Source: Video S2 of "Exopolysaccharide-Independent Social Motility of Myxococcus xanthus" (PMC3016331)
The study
The authors place wild-type and mutant M. xanthus, a rod-shaped gliding soil bacterium, on different surfaces and test what type IV pili, exopolysaccharides (EPS) and the surface itself contribute to cell movement.

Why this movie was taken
It shows strain SW504 (ΔdifA), which has pili but makes no EPS; its A (adventurous) motility system is intact, and it is classed as lacking S (social) motility on agar. The polystyrene was pre-coated with SuperBlock blocking buffer. Cells settled for 10 min, were overlaid with 1% methylcellulose in MOPS buffer and kept at 32°C for 1 h before recording. Video S1 is the same strain on uncoated polystyrene. Single greyscale panel, inverted microscope, 60× objective, no fluorescent marker; the dark rods are the bacteria. Images were taken every 10 s and replayed at 5 frames/s (50× real time); the file may repeat frames. No clock or scale bar.

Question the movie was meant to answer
How do individual cells of this EPS-deficient mutant behave on a blocked polystyrene surface in methylcellulose, and do they move along their long axes?

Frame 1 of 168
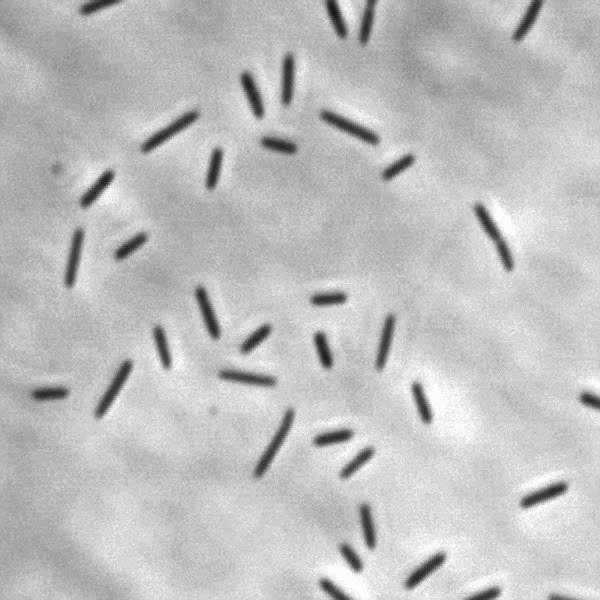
These Myxococcus xanthus cells can move in two ways. In S motility, type IV pili extend from a cell pole, attach and retract, pulling the rod forward along its long axis. Work on agar suggests that EPS on neighbouring cells or left on the surface gives the pili an anchor and triggers their retraction. In A motility, Agl-Glt complexes in the envelope grip the substrate and drive single cells along. Losing DifA, the chemoreceptor-like input to the Dif pathway, abolishes EPS but leaves the pili and the A machinery. The experiment therefore asks whether EPS-free cells can still travel when blocking protein covers the polystyrene, possibly masking sites that pili would otherwise grip. Other work reports that in 1% methylcellulose pili drive the movement and A motility is inactive [PMC4731782], which favours pili for any fast axial travel here, although this movie has no marker for either motor.

After an hour under methylcellulose, the cells lie flat and in focus along their length, so they are at or very near the surface. None stands on end, whereas many cells of this strain on uncoated polystyrene (Video S1) do; upright cells are read in other work as held by pili at a pole, so blocking may already have weakened that grip. The rods are mostly single, point in many directions and form no cohesive clumps, as expected without EPS, although sparse seeding could look the same. One long rod bends at a narrowed middle, so it is probably dividing. Movement cannot yet be judged.

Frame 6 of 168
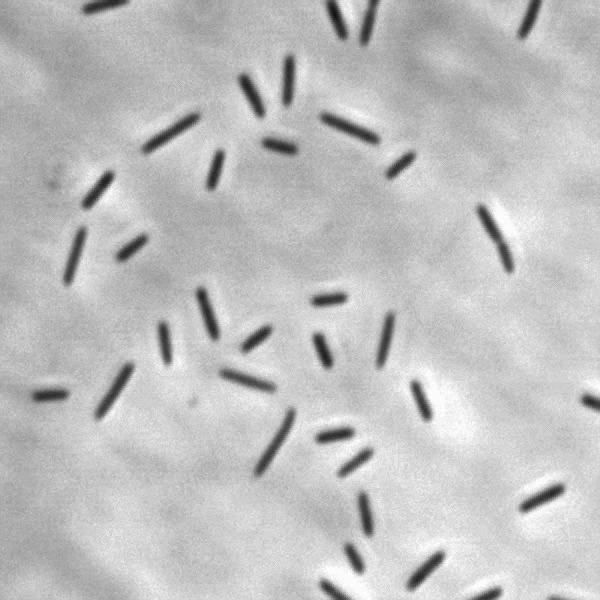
Most of these EPS-less cells are rocking in place without travelling: rods pivot by a few degrees while their centres hardly move. This wobble probably reflects thermal motion of cells held loosely, perhaps at one point, although brief pilus tugs could add to it. The recording shows a new image only every four or five frames, so this interval holds just two 10 s steps. A small suspended particle drifts about half a rod length while the cells beside it stay put, so they seem attached to the coated surface rather than floating.

Two rods are different. The short rod at the arc's far end shifts almost half its length along its own axis in one step, then slides most of the way back in the next. It therefore moves axially without keeping the ground it gains, as a pole pulled and then released, or a cell on an elastic tether, would do. A rod beyond the lower group holds its place at first, then shifts forward by about a quarter of its length, almost exactly along its axis and without turning. Passive drift would have carried the neighbours too, so an active pull or push is plausible in both. Blocking protein has therefore not clearly abolished axial movement, but few cells show it so far.

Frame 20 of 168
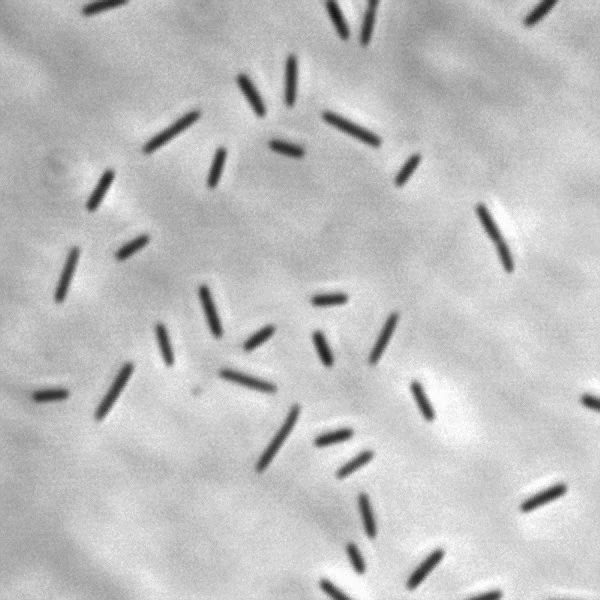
A second EPS-less rod now makes a sudden axial step, so the jump seen earlier was not unique to one cell. This rod, on the outer flank of the arc of cells, holds its place for most of the interval. It then slides about a third of its length between two closely spaced images, nearly pole-first and barely turning. Its neighbours stay put, which argues against bulk flow. Holding and then jumping fits a pilus retracting, or tension freeing a stuck pole, somewhat better than steady A-motility gliding, but A motility is not excluded. A short rod inside the arc instead creeps about a fifth of its length along its axis.

The lower group makes no comparable step, so sustained travel there is still unproven. Most cells still wobble: one short rod near the arc's end swings and partly returns, while another rod in the lower group tilts and keeps its new angle, perhaps pivoting about a loose contact.

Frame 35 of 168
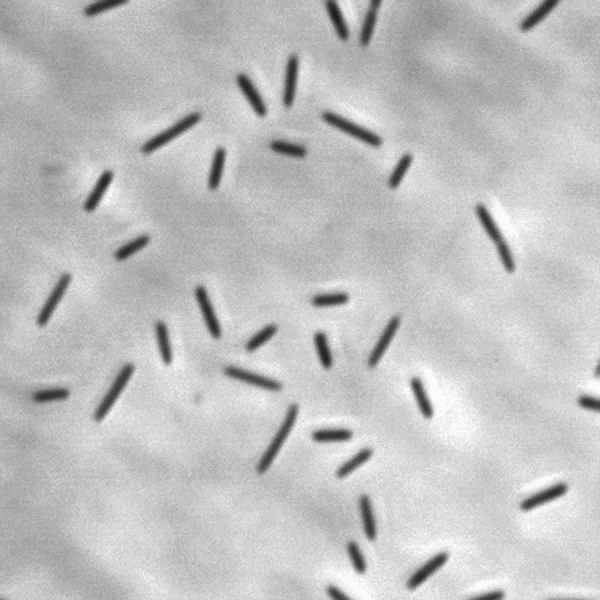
The EPS-less rod on the outer flank of the arc that jumped earlier now jumps again in the same direction, so its travel persists and pilus pulling becomes more plausible. It first slips back slightly, then advances about a fifth of its length, then nearly two-fifths more, each within one 10 s step. It travels pole-first along the axis it ends up on, about 10° from its starting heading, while its nearest neighbours hold still, so flow or sliding of the overlay is unlikely. The large steps are quick compared with A motility, which averages about 4 µm per minute in other work [PMC4014417]. A pilus gripping the surface ahead, turning the cell and then pulling it, would fit, but neither the pilus nor its anchor is visible.

The short rod at the arc's far end swings both ways and also shifts inward by about 0.3 of its length along its axis, losing part of that in the next step. Most other rods stay tethered, and one in the lower group tilts to a new angle. Blocking has not abolished axial movement, but large steps remain rare, perhaps because productive anchors are scarce.

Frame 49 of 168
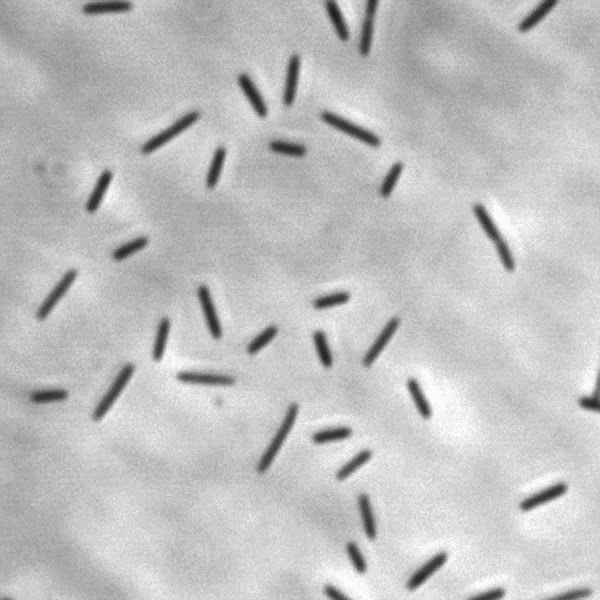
An EPS-less rod in the lower group makes the largest net advance so far, travelling about three-quarters of its length in one direction. It speeds up over three successive 10 s steps: about an eighth of its length, then a sixth, then nearly half in the last. Its leading pole swings about 10° toward the new path and the trailing pole follows, as expected if force acts at the front. A pilus anchored slightly off-axis and retracting would explain this, although release of a stuck pole could contribute. Drift is unlikely: neighbours hold position, and a suspended particle beside it moves the opposite way.

Other rods mainly pivot. A short rod in the lower group swings through its former heading, and the one at the arc's far end turns, shifts by about a quarter to a third of its length and swings back. That displacement is mostly inward along its axis but partly sideways, so it suggests a loose or changing contact rather than clean axial travel.

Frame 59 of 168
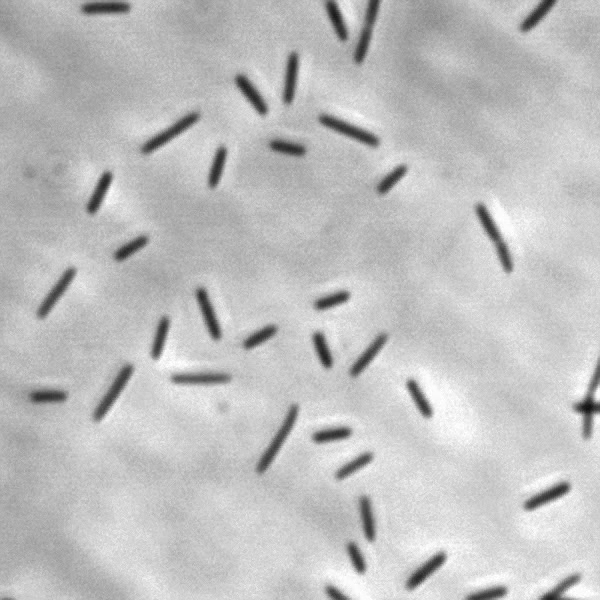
Individual EPS-less cells still travel along their long axes, and one now crosses another. The pole of a rod entering from the edge of the view first met a second rod lying across its path. Within 10 s it slides roughly half a typical cell length past it, and the darker crossing point shows the two bodies overlapping. The crossed rod turns and shifts only slightly, so it probably stays attached while the mover passes over or under it. In the next 10 s the mover hardly advances, still overlapping, perhaps because its pulling pole has reached its anchor or lost its grip.

In the same first step, an oblique rod in the lower group advances about a third of its length nearly along its axis, turning only a few degrees, and then holds. A burst of travel within 10 s followed by a stop fits pilus retraction better than steady gliding, although a stuck pole coming free could add to it.

The short rod at the arc's far end pivots about 20° with little net travel, and most others stay put.

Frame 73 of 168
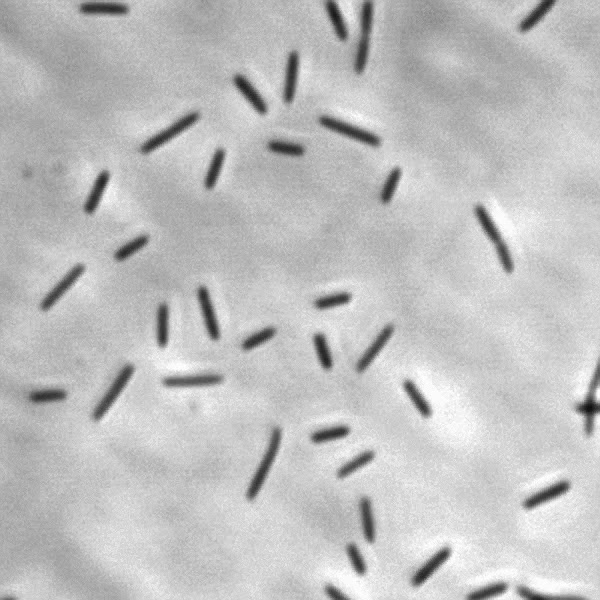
Several EPS-less rods now make axial steps in different directions, so each cell seems to be driven separately rather than carried by flow. The long, slightly bent rod in the lower group holds almost still, then jumps about a third of its length in the last 10 s step. Its leading pole heads about 8° off the old axis and the rear follows, still curved, as expected if force acts at the front. A pilus retracting would fit; release of a stuck pole could contribute.

A shorter rod near that group steps about a third of its length roughly the opposite way early on, then mainly pivots. The oblique rod that had advanced earlier slips back by about a sixth of its length, mostly late, so it loses half of its gain. Slow recoil of a tethered cell would explain that, as would a weaker pull from the other pole.

The mover in the crossed pair stays stalled, favouring a lost or spent pull. The short rod at the arc's end pivots about 20° with little net travel, so loosely tethered cells remain common.

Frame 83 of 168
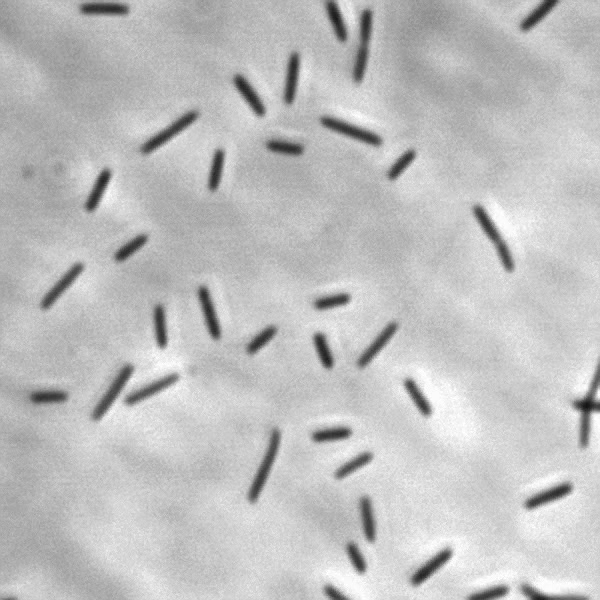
The EPS-less cells keep moving one at a time along their axes, and a cell's grip can evidently change. The short rod at the arc's far end, which had crept inward, reverses: it shifts outward by about a third of its length in each of two successive 10 s steps, turning nearly 20°, and so returns close to where it began. Net travel lies close to its long axis while neighbours stay put. Successive pilus pulls from the outer pole would fit, as would recoil on a tether, and thermal pivoting could add to the turn.

In the lower group, a rod slides more than half its length in the first step, then slows with its leading pole close to a neighbour's flank and swings to a new angle. The neighbour barely moves, so any contact did not dislodge it. A spent pull or a steric block could explain the stop.

The crossing mover advances again in the second step, by perhaps a quarter of a cell length, so its stall was a pause. Stop-and-go motion and reversal favour pili over steady gliding, without identifying the motor.

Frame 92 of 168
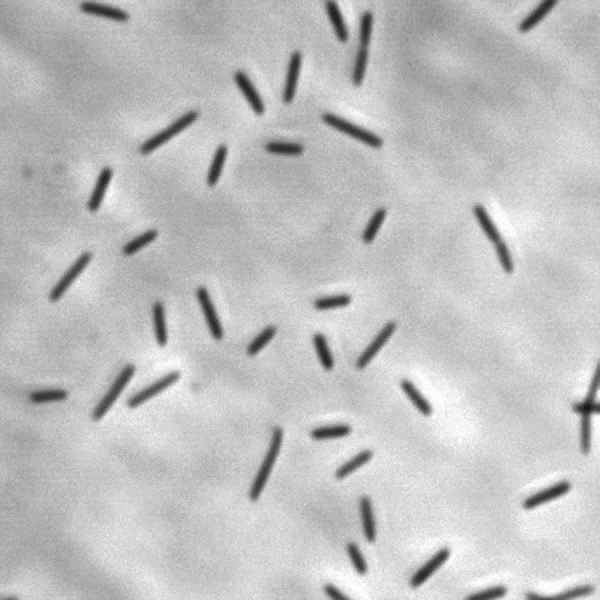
The short EPS-less rod at the arc's far end makes the largest axial run so far and again reverses direction, now heading inward after its outward steps. Within one 10 s step it jumps about 1.2 body lengths, turning nearly 20° toward its path. In the next it advances roughly another half length along nearly the same line, into the empty space inside the arc. Its neighbours stay put, so flow is unlikely. If the rod is 3–5 µm long, the jump averaged at least about 20 µm per minute, several times the mean A-motility speed of about 4 µm per minute reported elsewhere [PMC4014417]. That strengthens the case for pilus retraction, perhaps against blocking protein or exposed polystyrene, though the anchor is unseen.

In the second step, two adjacent rods on the opposite flank shift the same way, by about a sixth and a quarter of a length, along their roughly parallel axes. A shared local disturbance could contribute there. Most other rods stay tethered, so productive pulls remain infrequent.

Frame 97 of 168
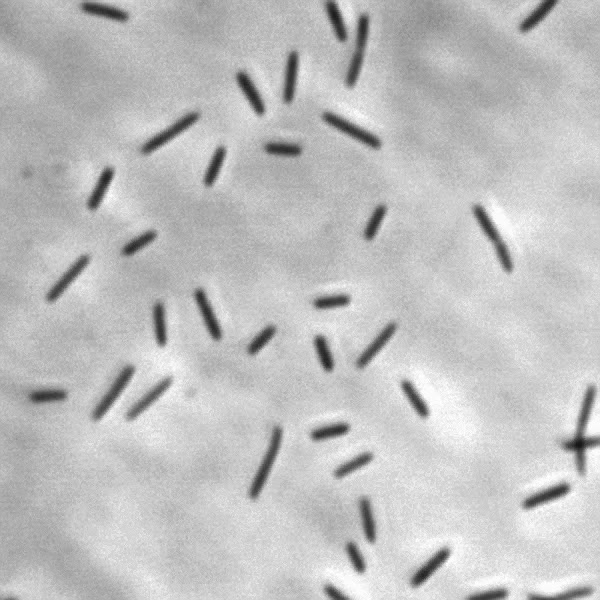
The crossed EPS-less cells now move as a coupled pair, showing that a moving rod and another cell can shift together. In a single 10 s step, the longer rod advances about a quarter of its length, nearly along its axis. The rod lying across it shifts broadside in the same general direction by roughly three-quarters of a typical cell length, while the nearest separate rod stays put. Bulk flow is therefore unlikely, and axial motility alone cannot explain the sideways displacement. The cells could be stuck together, or a pilus could link them, but neither link is visible. The crossed rod travels farther than its partner, so they also slide relative to each other. Its earlier apparent attachment was evidently not permanent.

The short rod that made the long run has nearly stopped, matching the stop-and-go pattern. In the lower group, an oblique rod turns about 10° with a small sideways shift, more like a loosened contact than axial travel.

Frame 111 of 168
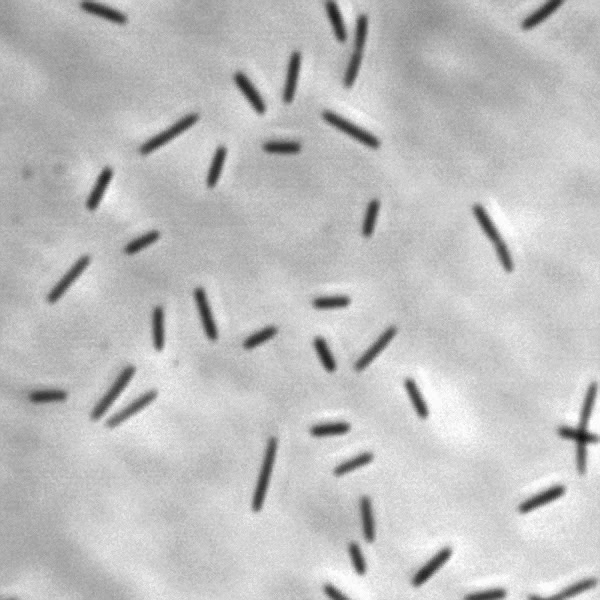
The EPS-less cells still make abrupt axial pulls in individual rods. In a pair of near-parallel rods flanking the lower group, one cell holds still, then moves about a quarter of its length within 10 s and creeps on a little, turning about 7° so that its leading pole ends near its neighbour's pole. The neighbour barely moves, so local flow is unlikely. In the last step the long bent rod also jumps about a seventh of its length and straightens. Tension from a pilus retracting at the leading pole could straighten it, but release of a stuck section would do so too.

The crossed rods no longer travel together. The one lying across swings about 15° and slips back along the longer rod by part of its earlier sideways shift while staying overlapped, which favours a loose, sliding contact over rigid adhesion. Other rods mostly pivot, including the earlier long-distance runner, now nearly stalled, so productive pulls remain brief and intermittent.

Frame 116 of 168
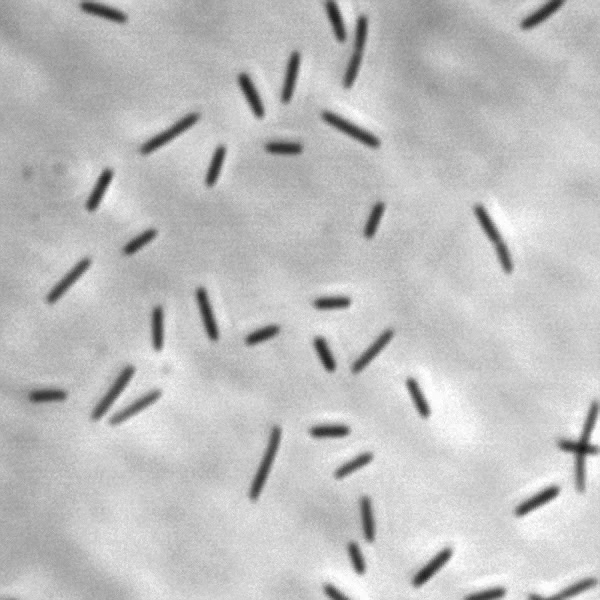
The coupled, crossed EPS-less cells shift together again, after a spell in which they slid independently. In one 10 s step the longer rod advances about a fifth of its length nearly along its axis, and the rod lying across it moves broadside the same way, by about a quarter of a typical cell length. The nearest separate rod only tilts and shifts slightly, in a different direction, so bulk flow is unlikely. The longer rod travels farther this time, which fits it dragging its partner through a slipping contact. A pilus link or adhesive surface contact could do this, but neither is visible.

The long rod in the lower group springs back by about an eighth of its length, undoing the jump it has just made, and its axis turns about 6°. It is bent again near one end, so its straightening was reversible. Position and bend recovering together suggest an elastic cell held by a fixed contact, stretched by a pull and then released.

Two rods in the arc pivot by 7–10° with little axial travel.

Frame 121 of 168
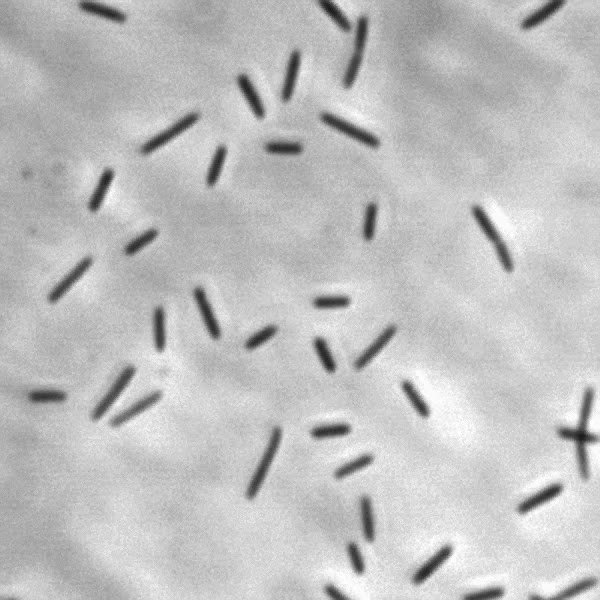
The crossed EPS-less pair moves together a third time, but backward. The longer rod retreats about a seventh of its length, and the rod lying across it moves broadside by nearly the same distance, so the two return most of the way they had just come with little slip between them. The longer rod also turns several degrees, staying kinked near the crossing. The nearest separate rod shifts much less, which argues against flow alone. A released pull springing back on an elastic contact would fit, as would a pull from the opposite pole; the step is too small to choose.

Other cells mostly pivot. The rod beside the kinked one at the top of the arc, long still, swings by more than 20° until its pole comes close to or touches its neighbour, so its grip has loosened at that end. In two short rods the pivot sits at a pole: one in the lower group swings about 10° while one end stays put, and another, on the inner side of the arc, turns about 15° around a nearly stationary pole. That suggests adhesion concentrated near one cell end. A tethered pilus could provide it, but so could any sticky polar patch, and thermal motion could supply the turning.

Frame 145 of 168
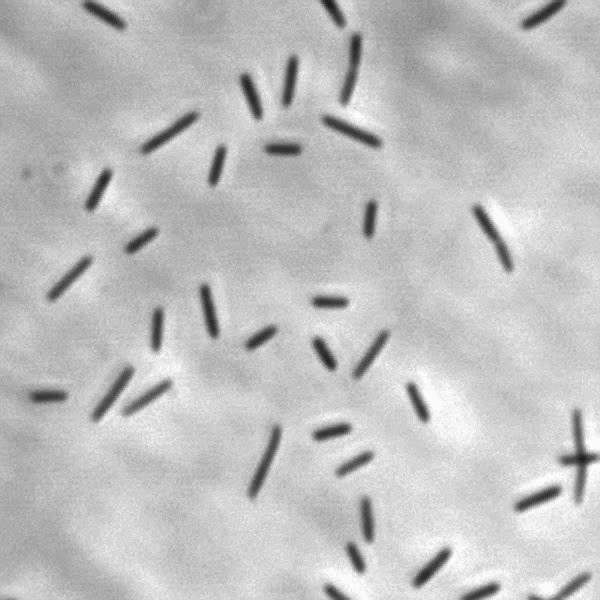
The coupled, crossed EPS-less cells make their clearest joint jump so far, with the longer rod's pull carried almost fully to its partner. The pair nearly holds still for most of the interval, then in the last 10 s the longer rod advances about 0.3 of its length and loses much of its kink. The rod lying across it moves broadside by the same distance, yet swings about 15°, so their contact passes on force while acting as a loose pivot. The nearest separate rod only tilts.

In the same step, the mobile rod of the near-parallel pair reverses: it steps about 0.3 of its length back, 10–15° off its axis, in a different direction from the crossed pair, while its neighbour stays put. Flow is unlikely, and separate pilus retractions would fit both jumps.

Earlier, the oblique rod in the lower group jumps about a third of its length, then slides most of the way back over the next 20 s, more like a brief pull and elastic recoil than sustained gliding. A long rod at the top of the arc, kinked at its middle, instead advances inward about a quarter of its length in small increments, the one pattern here that steady gliding would explain as well as weak pilus pulls.

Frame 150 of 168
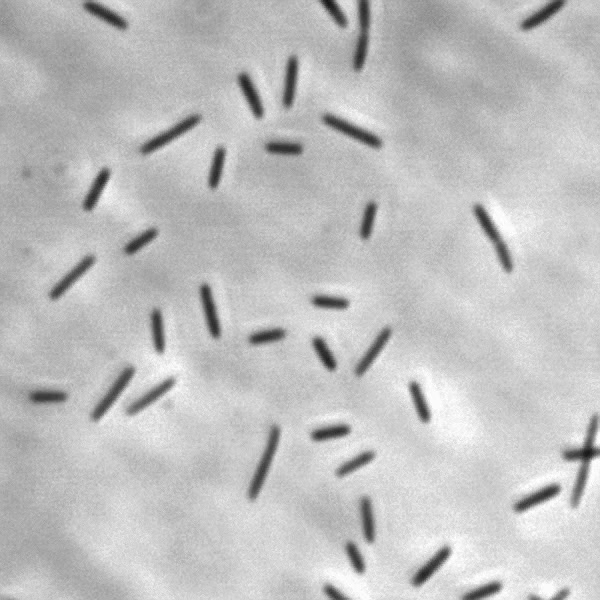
Two EPS-less rods travel along their axes in nearly opposite directions within the same 10 s, so each is probably driven by its own machinery rather than carried by flow. The long kinked rod at the top of the arc, until now creeping inward, reverses and moves outward by nearly half its length while turning only a few degrees. In one step it more than undoes its slow inward creep, which points to a pull from the other pole or a sudden release of tension rather than continued gliding. The kink persists and both halves move together; if this is a division constriction, the unseparated daughters still move as one body. Another rod, at the edge beyond the lower group, withdraws along its axis by about half a typical cell length. Both steps are quick enough to favour pili over A motility, without proving it.

The crossed pair makes no joint advance. The longer rod swings about 15° and nearly straightens, while its partner shifts slightly and keeps its angle. Their contact therefore still acts as a pivot, and the bend was elastic, perhaps relieved as tension or adhesion changed.

A short rod in the lower group turns about 20° with little travel, while most other cells hold position.

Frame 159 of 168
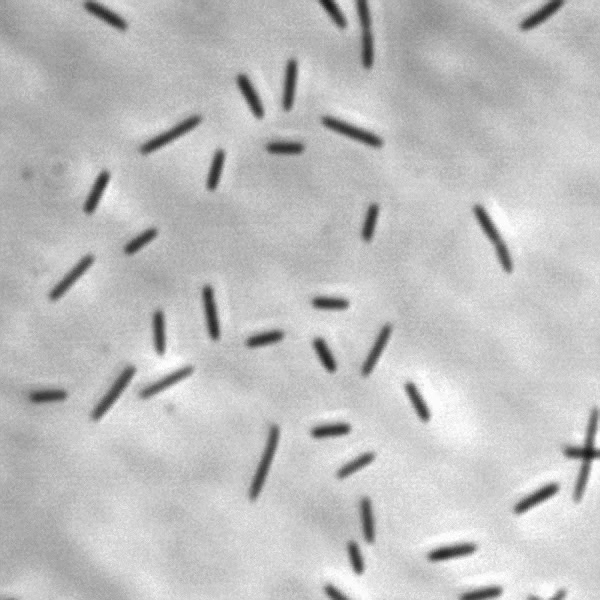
Two EPS-less rods advance, each turning as it goes. One, beyond the lower group, moves about half its length in two successive 10 s steps and swings about 30° toward its new path, after staying in place until now. A pilus anchored off to one side, or successive pulls from differently placed anchors, would fit the turn, though a pole slipping free could also cause it.

In the near-parallel pair, the same rod that jumped earlier moves again, by about 0.4 of its length and somewhat off-axis, while its partner stays put. It continues the return toward the lower group, retracing much of its earlier outward travel. Both movers take their first step together and in broadly similar directions, so a shared disturbance is harder to dismiss here, but the stillness of most other cells argues against bulk flow.

The kinked rod at the top of the view stops advancing, and its inner half swings about 15° relative to the outer half. If the kink is a division constriction, it acts as a flexible hinge rather than a rigid bend.

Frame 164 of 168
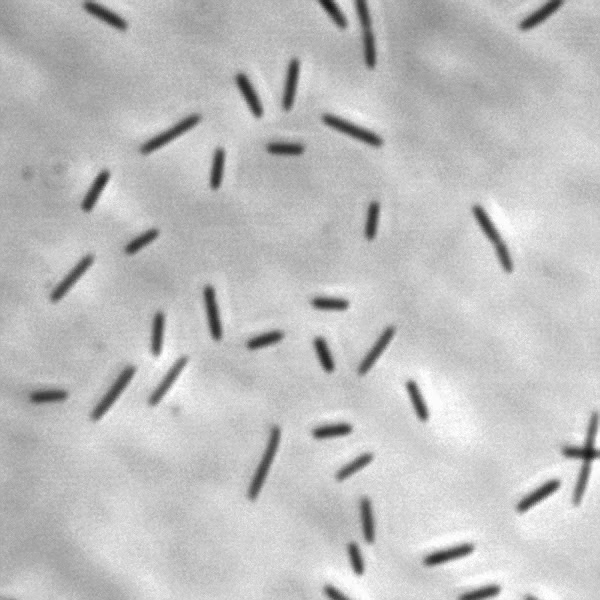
The EPS-less cells make little axial progress here, and the main event is a pivot. In the near-parallel pair flanking the lower group, the rod that had just jumped swings about 25° within 10 s while its centre stays almost in place, both poles moving in opposite directions. It ends nearly parallel to its partner, which holds still. A pole-first pull would normally carry the centre along, so pilus retraction alone explains this poorly. A contact near mid-cell with thermal turning fits better, perhaps after tension from the previous step was released. Unlike the earlier polar pivots, this suggests that the attachment point can lie along the body. Direct alignment by the neighbour is possible, but no contact is visible.

Several other rods turn by less than 10°, and the crossed pair slips only slightly. Large axial steps therefore remain intermittent: blocking permits them, but a cell that has just advanced can return to loose, non-productive attachment.

